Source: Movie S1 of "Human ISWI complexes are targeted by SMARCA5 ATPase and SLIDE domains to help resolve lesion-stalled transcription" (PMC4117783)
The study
The authors damage a small area of the nucleus in living human cells with a 266 nm UV-C laser, which makes UV photolesions but no strand breaks, and film GFP-tagged repair and chromatin-remodelling proteins to test their part in transcription-coupled repair.

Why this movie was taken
It follows CSB, a known transcription-coupled repair protein, for comparison with the remodeller SMARCA5. CSB-deficient human CS1AN fibroblasts stably express GFP-CSB (green, the only marker). Single panel, Leica SP5 confocal. The first 14 frames are 5.2 s apart and later ones 10 s apart, about 170 s in all. The printed date clock runs from 10:04:54 to 10:07:40; the t counter appears to restart partway. Scale bar 2.5 µm.

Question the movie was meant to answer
Does the distribution of the GFP-tagged protein change after local UV-C damage, and if so where and when?

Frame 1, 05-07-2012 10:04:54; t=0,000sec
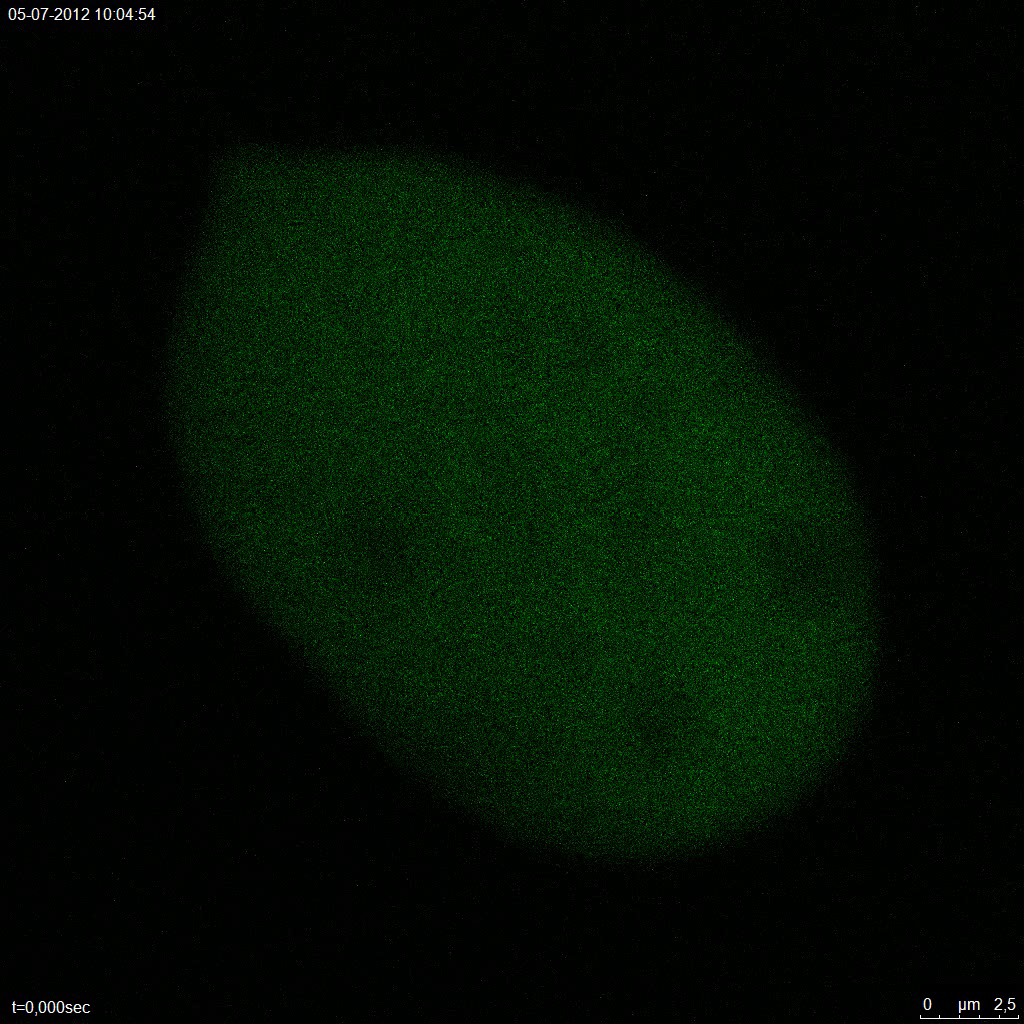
This is the nucleus of a living human fibroblast whose missing CSB has been replaced by GFP-CSB, assuming the file is Movie S1 rather than the SMARCA5 one. CSB is a SWI/SNF-family, DNA-dependent ATPase. From other work, it mostly diffuses through the nucleoplasm and touches elongating RNA polymerase II only briefly [PMC10831951]. When the polymerase stalls at a UV photolesion in a transcribed strand, CSB binds it for longer and recruits CSA and then downstream repair factors [PMC7192910]. A local UV-C pulse should therefore create a patch of stalled polymerases, and the experiment asks whether CSB is retained there, and how quickly. Because GFP reports only where the protein is, any local brightening would mean net accumulation, not completed repair.

At present CSB shows no preferred site. It fills the nucleus almost evenly, with no focus, and the surrounding cytoplasm is almost dark, as expected for a nuclear protein. Three rounded areas, two toward one end and one nearer the middle of a long side, hold roughly a quarter to a third less CSB than their surroundings. They are probably nucleoli, though without a nucleolar marker this is a guess: in another study, GFP-CSB in CS1AN cells was stronger in nucleoli than around them [PMC6269539]. This looks like the undamaged baseline, with a mobile pool available throughout the nucleus, although the frame does not mark the laser pulse, and damage too recent to have gathered CSB would look the same.

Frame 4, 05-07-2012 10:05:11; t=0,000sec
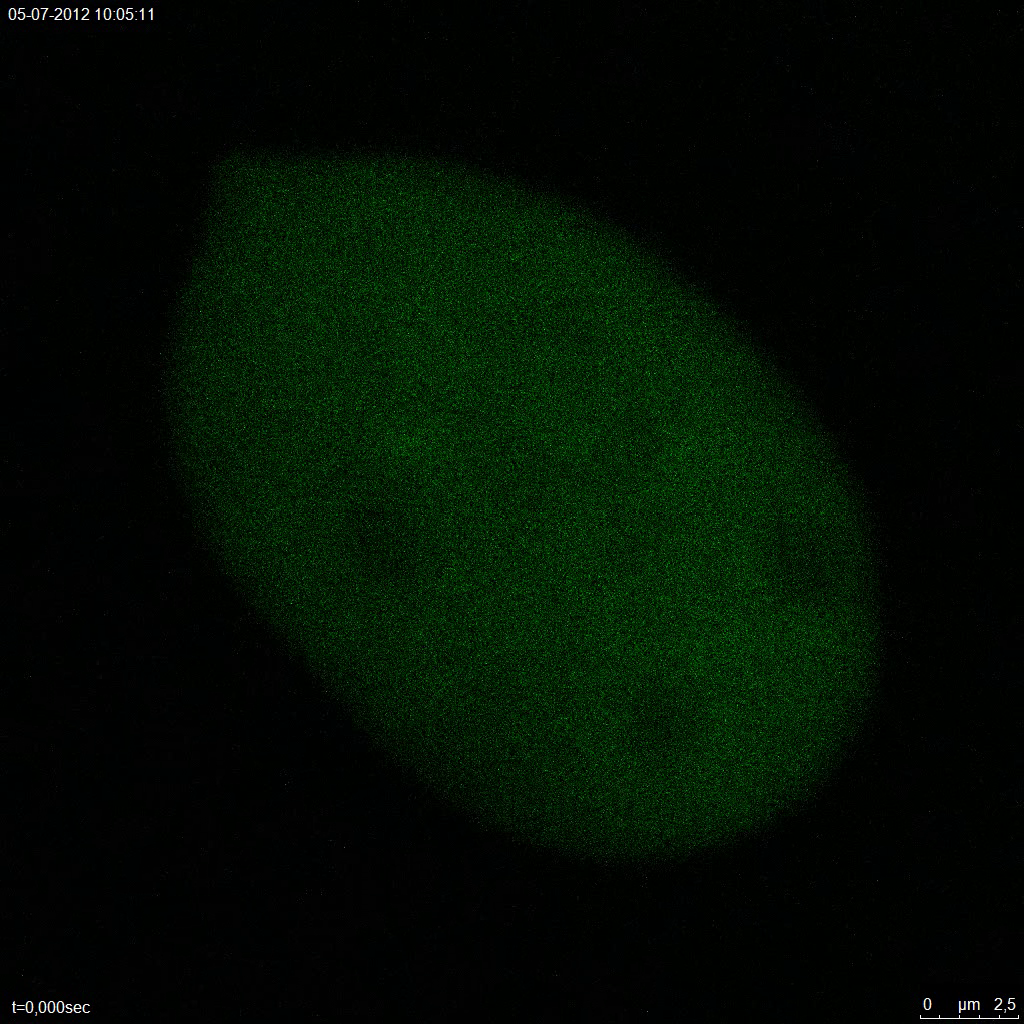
CSB stays spread through the nucleoplasm for about the first ten seconds, with no local gathering across three successive frames. The dimmer, probably nucleolar areas also hold their positions, so this stable distribution strengthens the earlier reading of a baseline.

In the newest frame, 10:05:11, CSB has begun to gather in a small patch of nucleoplasm near the dim area on the long side. The patch is just over 1 µm wide and about 25% richer in CSB than its surroundings, where the baseline frames varied by only a few per cent, so the difference is small but clear of the noise. The time counter returns to zero at the same frame, which probably marks the irradiation step, with the UV-C pulse delivered just before or during this scan, although the pulse itself is not visible. CSB would then be arriving within seconds, as a mobile protein can when diffusion alone brings it to newly stalled polymerases. One frame cannot show whether it will be retained.

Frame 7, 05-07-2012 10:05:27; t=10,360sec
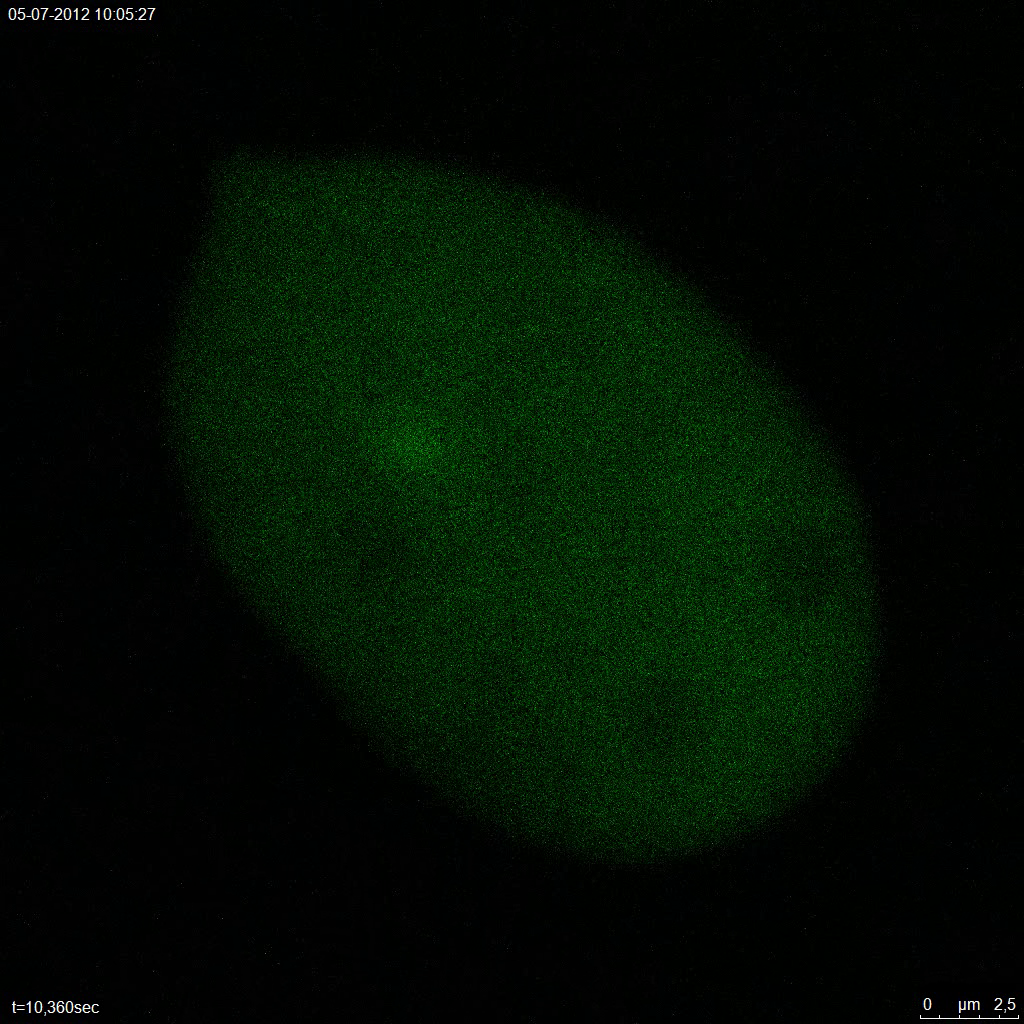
CSB is now concentrated at one site, so the recruitment seen as a weak patch at 10:05:11 is real. By 10:05:17 the patch has become a clear focus about 1.5 µm wide at half height, its centre richer in CSB than the surroundings by up to about 90%. It holds its place near the mid-side nucleolus through 10:05:27. The nuclear outline barely moves, so CSB has redistributed rather than drifted into view.

The strong rise comes in one step of about 5 s. The centre then eases from about 90% to 75% above the surroundings over the next 10 s, while the flanks gain a little CSB and the focus widens, so the total excess hardly changes. Diffusing CSB probably meets polymerases that stall almost at once where lesions are dense, and stays bound longer there. In another cell line damaged with the same kind of laser, CSB accumulation dropped when transcription was blocked beforehand [PMC10831951]. GFP-CSB alone cannot show that stalled polymerase is the partner here.

The rest of the nucleoplasm stays evenly filled. The extra CSB at the site amounts to only about 1% of the nuclear signal in this optical section, so the free pool is barely drawn down.

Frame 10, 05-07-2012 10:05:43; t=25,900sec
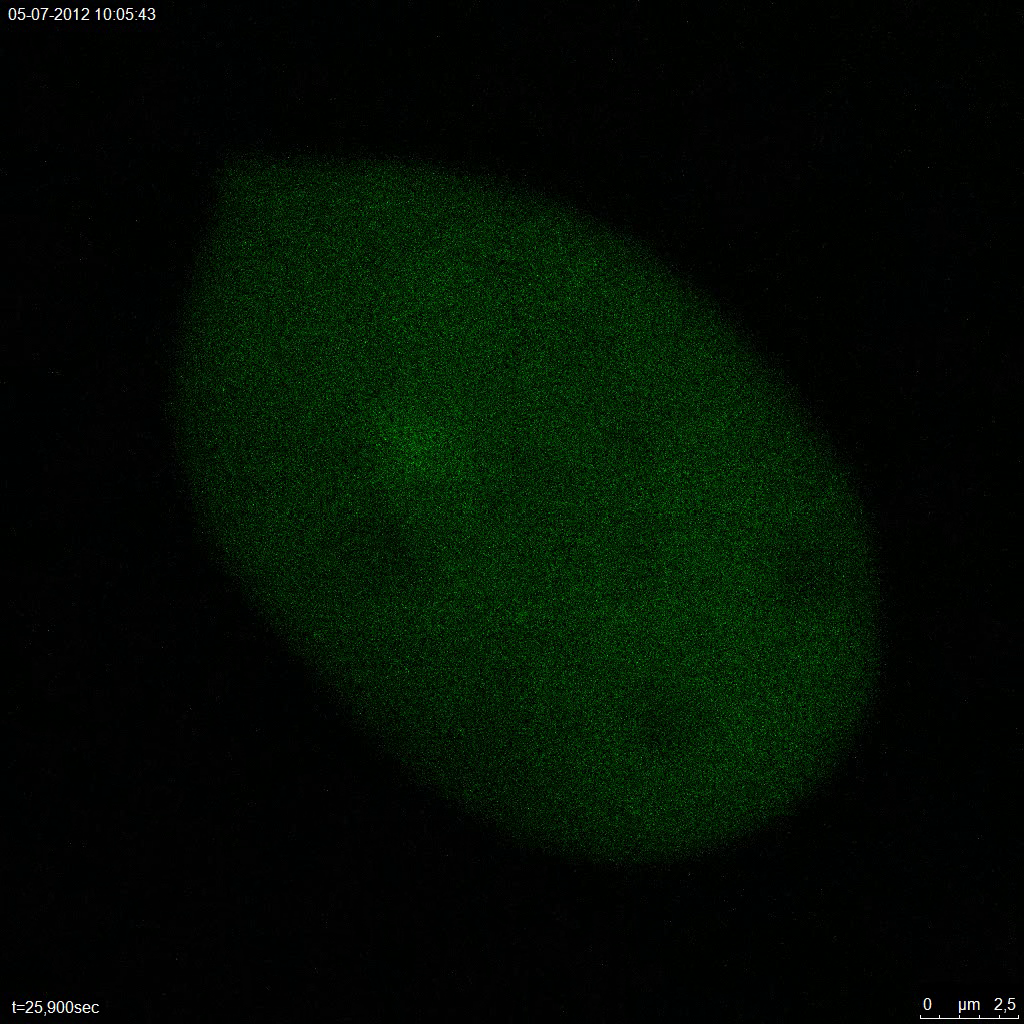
CSB is spreading out slightly within the damaged site rather than adding to it. From 10:05:32 to 10:05:43 the centre of the focus holds about 65–80% more CSB than the surrounding nucleoplasm, down from about 90% when the focus first stood out, and the focus widens to about 1.9 µm at half height. The total excess stays about the same, so the centre's loss is matched by gain on the flanks. The nuclear edge stays as sharp as before and the nucleus as a whole loses only about 1–2% of its signal, so blur or bleaching is unlikely to be the main cause.

Net recruitment was therefore essentially complete within about 10 s, with binding and release roughly in balance for the site as a whole. The limit is probably the number of binding sites, likely polymerases stalled at lesions, because plenty of CSB remains in the nucleoplasm. The outward shift could come from chromatin loosening around the lesions, or from CSB leaving the most heavily damaged centre and binding at its less damaged margin; GFP-CSB alone cannot separate these. The steady total also cannot tell whether the same molecules stay bound or keep exchanging; photobleaching the focus and watching for recovery would. Persistence argues against a brief laser-induced flash.

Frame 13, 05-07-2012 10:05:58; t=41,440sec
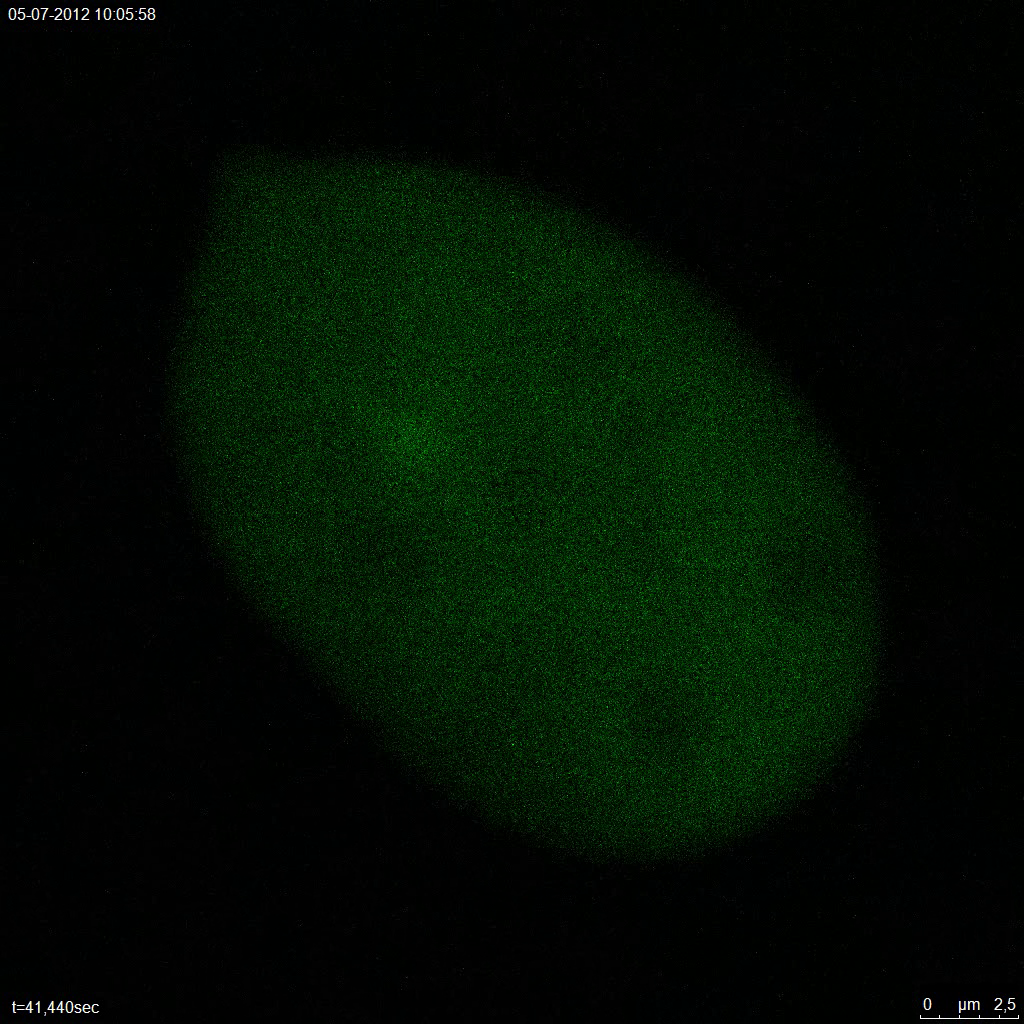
CSB has settled into a broader, lower distribution at the damaged site, still present about 40 s after the clear focus appeared. The centre now stays near 60–65% above the surroundings and the focus near 2 µm wide at half height, so the early loss from the centre has largely stopped. The total excess is about what it was at the start. Nucleoli remain poorer in CSB, the nucleoplasm keeps its abundant pool, and no second site forms.

The focus remains strongest near its centre and fades outward, with no depleted core or surrounding ring. CSB retention therefore probably still follows the local density of lesions and stalled polymerases. If CSB was displaced from the most heavily damaged chromatin, that was only partial.

The steady total suggests that binding sites are not yet being cleared faster than CSB occupies them. That is reasonable on this timescale: in another human cell line, CSB stayed immobilised after UV and regained nearly normal mobility only after 4–5 h [PMC10831951]. GFP-CSB alone cannot show whether CSA or the excision factors have arrived.

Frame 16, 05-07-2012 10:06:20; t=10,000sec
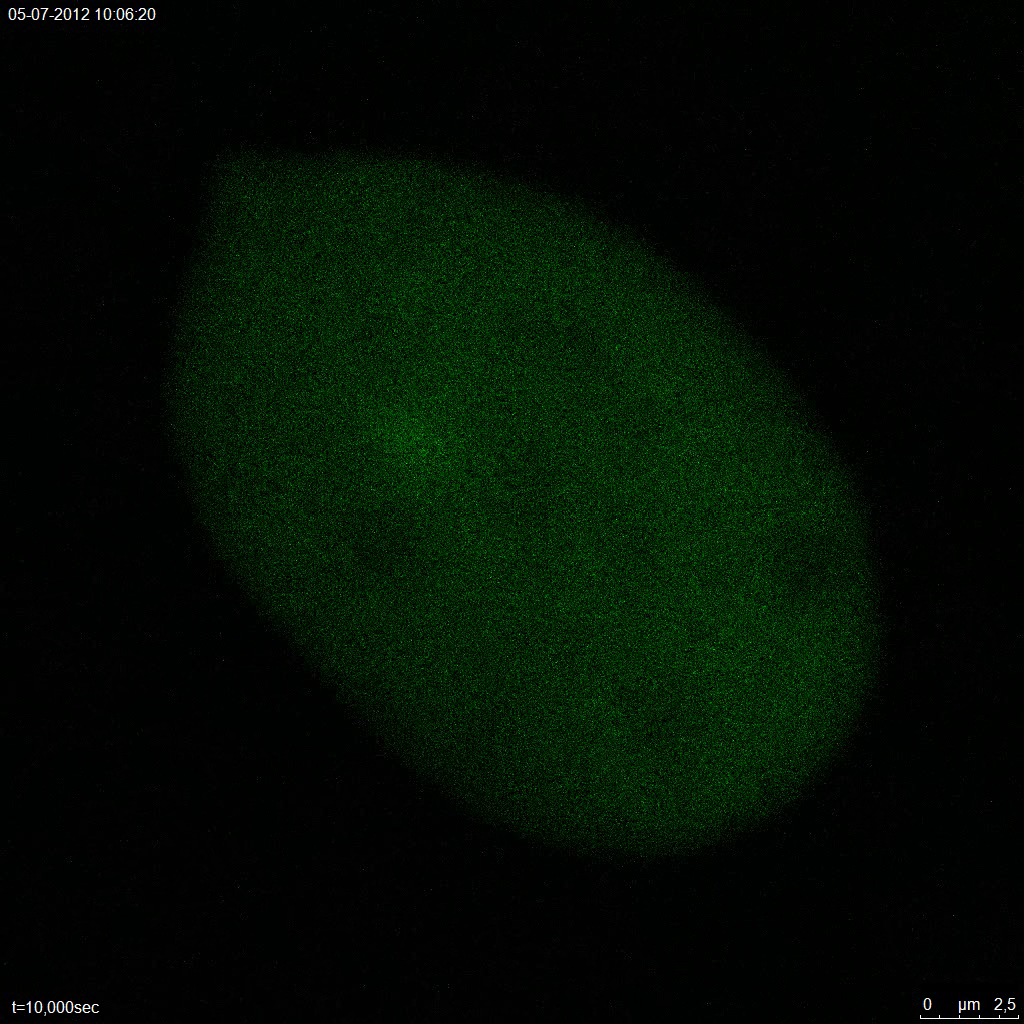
CSB remains held at the damaged site about a minute after the clear focus formed, with no visible net change since about 10:05:43. The focus stays in the same nucleoplasm near the mid-side nucleolus, still about 2 µm across and brightest near its centre, at about 60% above its surroundings. The whole nucleus is only 1–2% dimmer by 10:06:20, and the total excess of CSB at the site is unchanged. That argues against selective release of CSB from the lesions; the general dimming is more likely slight bleaching or flicker.

The counter restarts at 10:06:10, yet no second site appears and the existing one does not step up, so this restart probably marks only the switch to 10 s sampling rather than another UV-C pulse.

Persistent binding fits polymerases that remain stalled while repair is still under way, though the polymerases themselves are unlabelled.

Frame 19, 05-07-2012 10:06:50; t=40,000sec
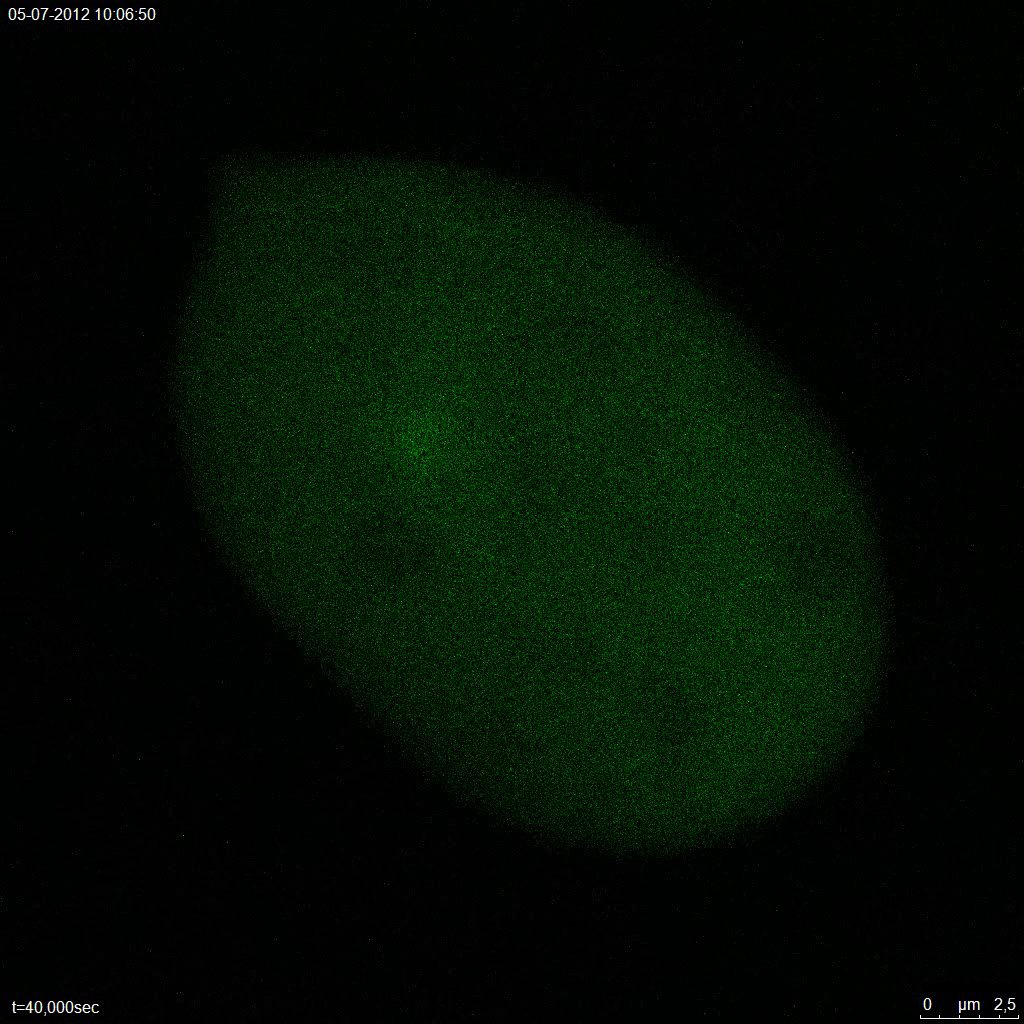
CSB remains held at the damaged site about 90 s after the clear focus formed, with no sustained net gain or loss. Its centre stays roughly 60–70% above the surroundings and its width near 2 µm; the small differences between time points show no trend, and no second site appears.

The nucleus shifts sideways slightly between 10:06:30 and 10:06:40, by about 0.15 µm at both ends, and the focus moves about as far in the same direction. So small a shift is only a hint, but it fits a CSB-rich site anchored to the nuclear interior, as expected if CSB binds polymerases stalled on damaged chromatin. An anchored site can still exchange its CSB molecules with the abundant nucleoplasmic pool. The probable nucleolus nearest the rounded end has become fainter than in the first frames, so the nucleus may also be tilting slightly through the optical section there.

The sustained enrichment suggests that most binding sites are still available, so there is no sign yet that repair has cleared them.

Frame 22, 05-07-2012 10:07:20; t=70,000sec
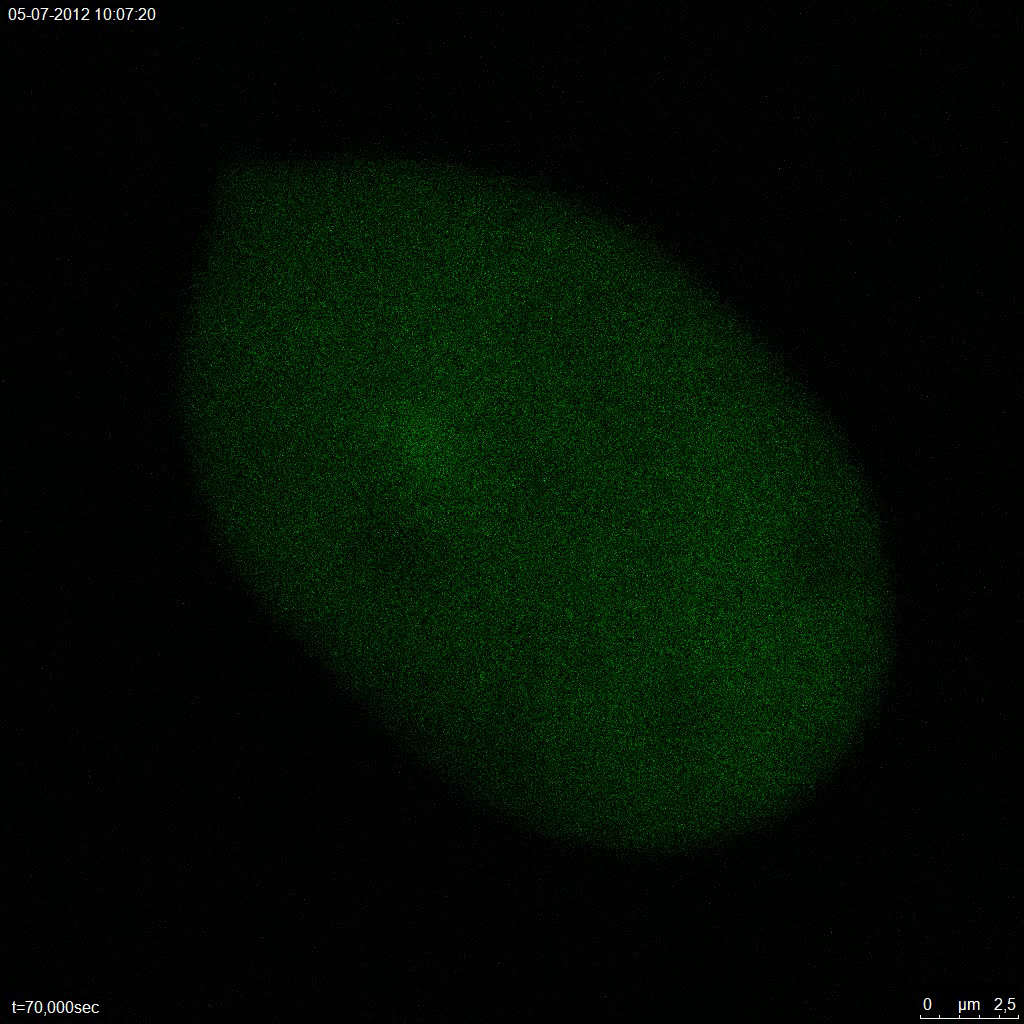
CSB is still retained at the damaged site two minutes after the clear focus formed, with no sustained gain or loss. The focus keeps its size and its spacing from the mid-side nucleolus. At 10:07:20 its very centre looks slightly fainter, although the surrounding nucleoplasm has not dimmed. The drop is no larger than the flicker seen between earlier frames and the total excess of CSB is unchanged, so it cannot be read as release.

The nucleus keeps drifting: the edge nearest the focus and the opposite edge both move the same way, by 0.1–0.2 µm, and the focus moves with them. This is mostly movement of the whole nucleus rather than retraction of one edge. CSB stays enriched at the same internal site as the nucleus moves, which again fits binding to damaged chromatin. The polymerases there probably remain stalled, with CSB occupancy kept up by continued binding or by exchange with the free pool, two possibilities this movie cannot separate.

